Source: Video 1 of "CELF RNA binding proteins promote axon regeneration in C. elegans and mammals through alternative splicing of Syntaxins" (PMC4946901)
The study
The authors cut single axons with a laser in living C. elegans, including the axon of PLM, a touch-sensing neuron, and measure regrowth. They ask what the neuronal RNA-binding protein UNC-75 does in this process, and compare wild-type animals with mutants.

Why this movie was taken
It is the wild-type reference, to be compared with matching movies of mutants. It shows the tip of one regenerating PLM axon in a wild-type animal, imaged by confocal microscope with the worm held still by agarose beads. Green is fluorescence labelling the neuron; the paper uses a GFP reporter for PLM elsewhere but does not name the one used here. Single panel. The printed clock gives time after the cut, from 14h00m to 14h59m; 60 frames, so about 1 min apart. The white bar is a scale bar whose length is not given. The orientation of the worm is not stated for this movie.

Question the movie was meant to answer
How do the shape and position of the tip of a cut wild-type axon behave over one hour, starting 14 h after injury?

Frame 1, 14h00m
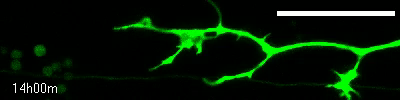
PLM is a touch-sensing neuron whose cell body sits in the worm's tail and sends a long axon forward along the body wall. In work on this and similar neurons, cutting the axon triggers calcium influx and DLK-1 MAP kinase signalling, after which the stump rebuilds a growth cone and microtubule growth at the injury site rises (PMC4892358). Actin drives a growth cone's filopodia and lamellae while microtubules advance behind to consolidate new shaft. UNC-75, a neuronal splicing factor (PMC3585155), may shape the transcripts this programme needs; this wild-type hour sets the baseline for the mutants.

At 14 h the axon has already re-formed an elaborate, branched ending rather than a sealed stump. The shaft, presumably continuous with the cell body beyond the field, gives off a side branch bearing a spiky, growth-cone-like swelling at the field edge, so its true end may lie outside, then a second branch with a curved tip. Farther out, the axon spreads into a web-like expansion bearing two tapered processes, and a thin process leaves nearby. Several ends thus seem to be exploring at once, though one frame cannot show which are advancing. The first branch's swelling straddles a faint, thin neurite, and the second branch's tip reaches it. This neurite runs the length of the field and could be the severed distal axon or a neighbour; contact or fusion cannot be judged. The dim round bodies are probably autofluorescent gut granules.

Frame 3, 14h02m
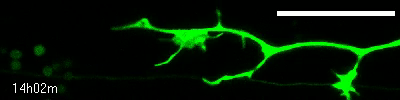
The axon is remodelling its far end within minutes while its trunk holds still, which suggests labile actin-rich protrusions on a shaft probably stabilised by microtubules. The long thin process beside the web was still there at 14h01m but is a short stub a minute later. That is fast enough for filopodial collapse, although tilting out of focus could contribute.

The web spreads and fills in like a lamella, sending a faint new spike forward. The strut that closed its small loop has come free at one end, so that link was not a lasting one. Meanwhile the angled process below thins, loses its swelling and shortens slightly; its cytoplasm may have drained back into the web. A small stub on the shaft lengthens into a filopodium, while a spike at the branch point disappears.

The foremost process creeps forward only slightly, and the two side branches keep their positions. So far the axon is mostly exchanging protrusions, with little net extension.

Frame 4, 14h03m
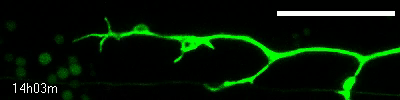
The axon now seems to shift its effort forward, extending its leading end while pulling in protrusions behind it. The foremost process reaches well past its previous tip, by roughly a third of the scale bar's length, even allowing for a slight shift of the animal. It carries a crown of thin filopodia near its new end, as an actin-driven exploratory tip would. This is a large gain for one minute. The axon's outline changes more than twice as much as in either earlier minute, at the web and side branch too, and more gut granules are in view, so part of the process may have come into focus rather than grown.

Behind it, the web loses its broad lamella and condenses around a small opening. Its angled process shortens sharply, and the freed strut and the shaft's small filopodia disappear. The swelling on the proximal side branch also loses most of its spikes, though the field edge cuts off its end. Retracted cytoplasm and membrane could be feeding the leader, but the frames cannot show that transfer. The main shaft and branch points persist.

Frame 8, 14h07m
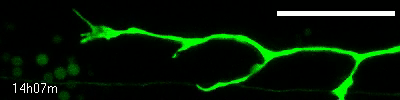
The axon is turning its thin forward probe into a growth cone and then into shaft, the engorgement and consolidation steps described for growth cones elsewhere. The node where the filopodia met swells within a minute and becomes a broad, spiky cone by 14h05m. Its foremost filopodium shortens meanwhile and one side filopodium is lost. By 14h06m the cone fans out forward-pointing filopodia, and a minute later one is much longer, angled away from the shaft line.

Behind the cone, a bulge on the process flares with a brief spike, then flattens as the process thickens. The old web closes its opening and shrinks to a stub with a thin tail. Cytoplasm is probably flowing forward and microtubules may be entering, though neither is labelled. The leader's persistence shows it is a real process, but allowing for the animal's slight shift its farthest reach has not increased: the axon has filled in ground already explored. The second side branch also thickens, with a bulge near its base, so the leader is not the only active end.

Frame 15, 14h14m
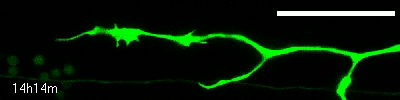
The axon goes back to probing, lets its cone's bulk fall back, and then sends out a new leader. From 14h07m to 14h12m the front stalls: its long filopodium shortens away, the cone draws back by about a tenth of the scale bar and becomes a forked, then ragged mass. Meanwhile the cone's neck throws out one long forward-angled filopodium after another: one on the flank away from the faint neurite at 14h09m, gone by 14h11m, when another stands on the neurite side and then shrinks. Such turnover suggests actin probes failing to find lasting adhesion or microtubule support.

By 14h14m the thickest part of the ending has moved back to this neck, roughly a fifth of the bar behind the cone of 14h07m, so cytoplasm has probably flowed backward. Extension nevertheless comes in a burst from the thinned front. A short point appears by 14h13m and lengthens within a minute into a tapered process, passing the 14h07m reach by roughly an eighth of the bar. With most of the bulk behind it in a spiky swelling, this is a probe, not yet consolidated shaft.

The old web's stub loses its tail but sprouts new spikes, so that site remains protrusive. The second branch loses its basal bulge and thins without advancing, weakening the earlier suggestion that it was also gaining ground.

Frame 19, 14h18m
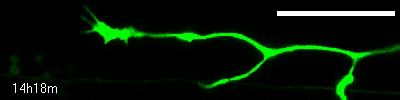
The axon withdraws its new leader but moves its growth cone's bulk forward again to the leader's base, so cytoplasm advances while the farthest reach falls back. Within a minute the tapered probe shortens markedly, and by 14h18m the longest reach has dropped by about a fifth of the scale bar, so the 14h14m burst was a transient probe.

Meanwhile the small node at its base swells and becomes a second spiky cone by 14h16m. The older swelling thins, and by 14h18m the two have joined into one cone, its thickest part roughly a fifth of the bar farther forward. That is about where the cone stood from 14h07m to 14h12m, so the axon regains ground rather than winning new ground. Cytoplasm probably flows between the two sites, perhaps with microtubules entering the node.

The older swelling's long backward filopodium appears by 14h15m and is gone by 14h18m, while new filopodia fan from the front, angled off the shaft line. This may be the start of a turn. The old web's stub smooths into a spindle, losing the protrusive activity it had regained. The side branches hold position; dimming of the shaft and granules suggests focus drift.

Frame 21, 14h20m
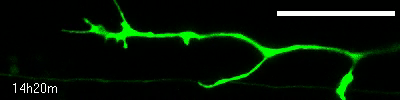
The axon splits its newly joined cone into two competing protrusive sites, sending one probe ahead and another sideways. By 14h19m the front of the cone has thinned around a dim patch while its rear has fattened, so cytoplasm has probably drained backward. The forward filopodium still lengthens, mostly in that first minute, gaining about a sixth of the scale bar by 14h20m and nearly regaining the 14h14m reach. A small node then fills at its base, as happened before the last cone advance.

The rear mass throws out a side filopodium that by 14h20m leaves the field from a broad triangular base; it may be a new probe or the 14h19m one swung round. The angled front filopodia seen at 14h18m have shortened, which weakens my suggestion of a turn there.

The shaft just behind thickens, consistent with consolidation or backflow. The old web's spindle sprouts a blunt peg, so it was quiet, not finished. Both side branches hold position.

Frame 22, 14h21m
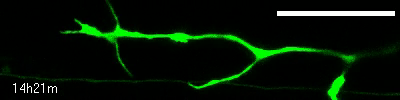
The axon is moving its cytoplasm into the front node while the site behind it becomes a base for long sideways probes. The node seen filling at 14h20m swells within a minute into an elongated, forked cone, and the rear mass slims, so the backward drainage has probably reversed. As before, the mass advances while the reach falls: allowing for the animal's shift, the foremost filopodium loses about a twentieth of the scale bar.

A short spike on the rear mass becomes a long, thin filopodium, gaining roughly a quarter of the bar in a minute. Its speed and thinness suggest actin assembly, though some of it may have swung into focus. It ends just short of the faint neurite, without visible contact, and the opposite filopodium persists, so the axon now samples both flanks.

The old web's peg is reabsorbed into a rounded swelling. The proximal branch's neck fades along with the nearby shaft, suggesting focus drift rather than severing.

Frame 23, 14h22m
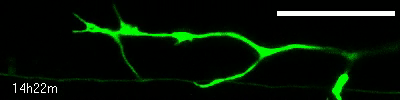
The axon's sideways probe now reaches the faint neurite, while its front cone gives cytoplasm back to the rear site. After allowing for the animal's shift, the probe has gained only about a twentieth of the scale bar, much less than in its previous minute, and its tip now overlaps the neurite. In other work, PLM can reconnect by fusing with its severed distal axon, a process that uses the fusogen EFF-1. Here the neurite's identity is unknown, and overlap in the image does not prove touch, let alone fusion. The slowdown could mean adhesion or simply an exhausted probe.

The front node shrinks into a slim fork around a tiny gap, and the rear mass fattens, so the forward transfer seen at 14h21m did not last. The foremost filopodium loses another twentieth of the bar, but its partner lengthens. The opposite side filopodium shortens until its tip is inside the field. The old web's swelling sprouts a small spike again.

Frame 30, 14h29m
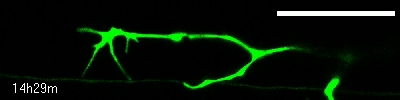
The axon abandons its forward fork and gathers its cytoplasm at the base of the sideways probe, building one compact cone that reaches toward the faint neurite. By 14h24m the probe has left the neurite and its tip has swollen, as a collapsing filopodium might. The 14h22m overlap was therefore not a lasting attachment.

The front node has shrunk to a short process by 14h26m. Allowing for the animal's shift, the farthest reach falls by about a tenth of the scale bar by 14h29m. The retracted probe regrows, and by 14h28m both it and a newer one overlap the neurite. The older probe lands almost where it had before, which may reflect local guidance or simply the same route. A third, from the neck, stops short of the neurite. The neurite does not visibly brighten, so nothing indicates fusion.

Protrusions on the opposite flank are withdrawn, biasing the cone toward the neurite. One runs back along the shaft for about a third of the bar at 14h24m from a thickened base and is a stub by 14h26m; a spike standing on the cone at 14h26m is also pulled in. The second side branch briefly sprouts filopodia, then reabsorbs them: it keeps its position but can still protrude.

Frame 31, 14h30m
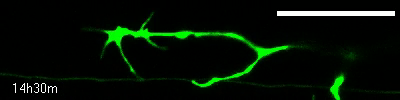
The axon drops one of its two probes to the faint neurite and opens a new exploratory site at the cone's neck, so the bias toward that neurite noted at 14h29m is already weakening. The probe nearer the front loses about a sixth of the scale bar in a minute, allowing for the animal's shift, and dims as it pulls clear, so its overlap was no lasting attachment. The other still overlaps the neurite and has a bright bead near its end, perhaps cytoplasm moving outward or early collapse. The neurite again shows no brightening that would suggest fusion.

The neck thickens into a small node. From it a new filopodium, about a fifth of the bar long, rises on the opposite flank, and a backward-angled one extends toward the neurite side; the latter may be an earlier spike that lengthened or swung. The foremost process dims while its reach barely changes. The proximal shaft has already left the focal plane, so this process is probably tilting out of focus rather than draining. The shaft and the side branch in view hold position.

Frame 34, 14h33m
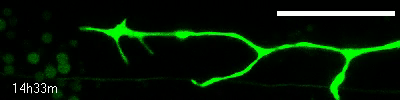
The axon lets go of the faint neurite again, as its cone draws in side probes and keeps its forward reach. The long probe still overlaps the neurite at 14h31m, then thickens and pulls clear by 14h32m; by 14h33m its tip has withdrawn about a sixth of the scale bar. This thickening while shortening fits filopodial collapse, with cytoplasm or actin bunching as the tip retreats, and argues against stable adhesion or fusion.

The neck's opposite-flank filopodium shrinks to a stub within a minute while a similar one stands on the cone, either newly grown or carried forward; that one thickens and shortens to a spur. The neck's backward spike also disappears, but a thin filopodium is there at 14h33m, so the neck remains protrusive.

The foremost process is bright again at nearly its 14h30m reach, just as the proximal shaft, side-branch neck and gut granules return to focus, showing the shaft continuous throughout. The proximal branch now crosses the faint neurite as a smooth strand and leaves the field, where at 14h00m a spiky swelling straddled the neurite. Its motile end, if it persists, lies beyond view, so this neurite did not stop it. The second side branch holds position.

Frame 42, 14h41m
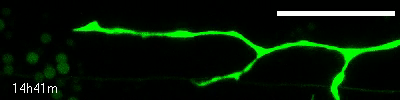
The axon extends a probe and then moves the whole cone along it, consolidating ground it had held before. By 14h36m the foremost process has gained about a sixth of the scale bar, then retracts slowly. A lump forms partway along it by 14h38m, and by 14h39m the thickest part of the ending sits there, roughly a fifth of the bar ahead of its 14h33m place. Cytoplasm probably flowed into the probe, perhaps guided by microtubules. The cone's bulk is now about where it was at 14h07m to 14h12m and 14h18m, but this time it leaves smooth shaft behind instead of a rival swelling. The final reach is only about a twentieth of the bar beyond 14h33m and short of the 14h14m peak, so the gain is mainly consolidation.

Meanwhile the probe toward the neurite thickens at its end and collapses, gone by 14h39m. The old web's swelling sprouts filopodia on both flanks, one thickening into a short branch, and then reabsorbs them, so that shaft segment can still protrude. The ending becomes a nearly spike-free wedge, its neurite-side bias lost.

The second branch's curved tip dims as a small spike forms midway; the neurite beside it has dimmed too, so focus drift is likelier than withdrawal.

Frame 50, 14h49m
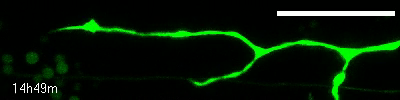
The axon gains new ground with a probe while its main cytoplasmic mass stays put. Reach changes little until 14h45m, then the foremost process extends over about three minutes and holds its gain, ending roughly a fifth of the scale bar farther out and past its 14h36m peak. It is long, tapered and faint at the tip, which fits actin-driven extension before consolidation. The node at its base smooths, twice raises a short-lived side spike, at 14h45m and 14h48m, and re-forms in nearly the same place.

Behind it, the newly vacated shaft still fires a long filopodium at 14h42m, a stub by 14h44m. The second branch and its fork also sprout short spikes, then reabsorb them. That branch's curved tip brightens, lengthens slightly over the faint neurite, then returns almost to its earlier reach. The neurite brightens only temporarily, which points to focus rather than fusion.

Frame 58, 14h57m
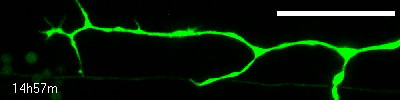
The axon breaks up its single cone, filling the forward probe while opening a branch on each flank. Its foremost tip gains less than a tenth of the scale bar, mostly by 14h50m, and then roughly holds. Behind it a second node swells by 14h52m, and by 14h56m the probe's end has become a spiky cone. Cytoplasm has therefore probably advanced into ground gained earlier, as in previous cycles, but this time it is shared among three sites.

From the second node a thin filopodium gains about a seventh of the bar in a minute, overlaps the faint neurite by 14h54m, and at 14h55m passes beyond it by nearly a tenth of the bar. It then thickens while drawing back, and by 14h57m ends at or just short of the neurite with a bright bead near its tip. In this view the neurite is thus neither a barrier to the probe nor the end of its path; the two may lie at different depths. The thickening could reflect microtubule entry or material bunching as the tip retreats, but nothing shows fusion.

The old cone's opposite-flank filopodia are pruned to one spur, which lengthens out of view by 14h57m. The shaft and old web swelling sprout short spikes too, while both side branches hold position.

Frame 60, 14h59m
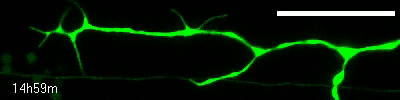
The axon disperses the cone it had just filled and spends the material on thin probes, so the consolidation suggested at 14h57m was incomplete. Within a minute the cone's front thins while its cytoplasm bunches behind; by 14h59m two small nodes remain. The foremost tip nevertheless gains almost a tenth of the scale bar, mainly in the last minute. A sideways filopodium appears at the forward node and is already shortening, while another rises from the rear node on the opposite flank.

The probe toward the neurite pulls clear of it at 14h58m with a brief bulge near its base, then thins and regrows until its tip meets the neurite again at 14h59m. Such quick release and return looks like filopodial cycling and weakens the case for stable adhesion or microtubule entry. The opposite-flank branch thins too. Far behind, the old web swelling sends out two filopodia, the longer more than a quarter of the bar, probably by actin assembly.

Over the hour, this wild-type axon advances in fits through rapid probing and pruning, while its trunk and two side branches persist.

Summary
A cut touch neuron rebuilds a motile ending on its axon. Actin probably drives the filopodia, and cytoplasm, perhaps with microtubules, then fills those that become shaft; only the neuron's overall fluorescence is visible here. At 14h00m, PLM's axon ended in a web, with two side branches on a steady shaft. The forward process reached far ahead by 14h03m, partly perhaps through focus, and became a cone by 14h07m while the web shrank. The cone's bulk fell back by 14h14m as a new leader shot ahead, then moved forward to the leader's base by 14h18m as that leader was withdrawn. From 14h20m to 14h33m, the axon divided its cytoplasm between competing sites and sent probes that overlapped a faint neurite, then released it. The cone moved forward again by 14h39m, now leaving smooth shaft, and a probe gained ground by 14h49m. Material then spread among several sites, ending at 14h59m in small nodes and thin probes. The trunk and both branch points persisted.

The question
The wild-type tip changes shape within minutes and advances unevenly. Measured from the second side branch's fork, the farthest reach grew by about 0.6 scale bar over the hour. Over half of that appeared by 14h03m, so focus may inflate it. Reach peaked at 14h14m, fell by 14h18m, partly recovered at 14h20m, and was about 0.27 bar short of the peak by 14h24m. It recovered in steps around 14h36m and 14h47m and by 14h59m exceeded the peak by about 0.15 bar. The main mass advanced less: after reaching the front by 14h05m it shuttled between two places about 0.2 bar apart until 14h39m, settled at the forward one, and from 14h53m spread slightly beyond it. The movie answers clearly for the dynamic shape, but only partly for position: the bar has no stated length, focus drifts, and this is one axon. It cannot show what UNC-75 does without the mutants.

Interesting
1. Cytoplasm often gathers at a node along or at the base of a probe before the cone moves there (14h16m, 14h38m), but some fillings reverse (14h14m, 14h22m, 14h59m), and until 14h39m the bulk kept returning to the same two places. Microtubule capture might decide which fillings persist. The pattern is fairly certain, the cause a guess. Image labelled actin and EBP-2 comets together.

2. The old web's site keeps sprouting filopodia from almost the same place on the shaft, including two at 14h59m, long after the cone left. Retained actin regulators or local adhesion could mark it. I am confident of the recurrence, not the cause. Track actin and adhesion markers there, then ablate the site.

3. Probes repeatedly overlap the faint neurite (14h22m, 14h28m, 14h54m), and the second side branch ends over it throughout. Yet one probe passes beyond it at 14h55m, and the proximal branch crosses it and leaves the field. The neurite might guide or hold some processes, or simply cross their path. Confidence is low. Identify it by following the axon from before the cut, take depth stacks, ablate it, and test for fusion by photoconverting cytoplasm and using *eff-1* mutants.

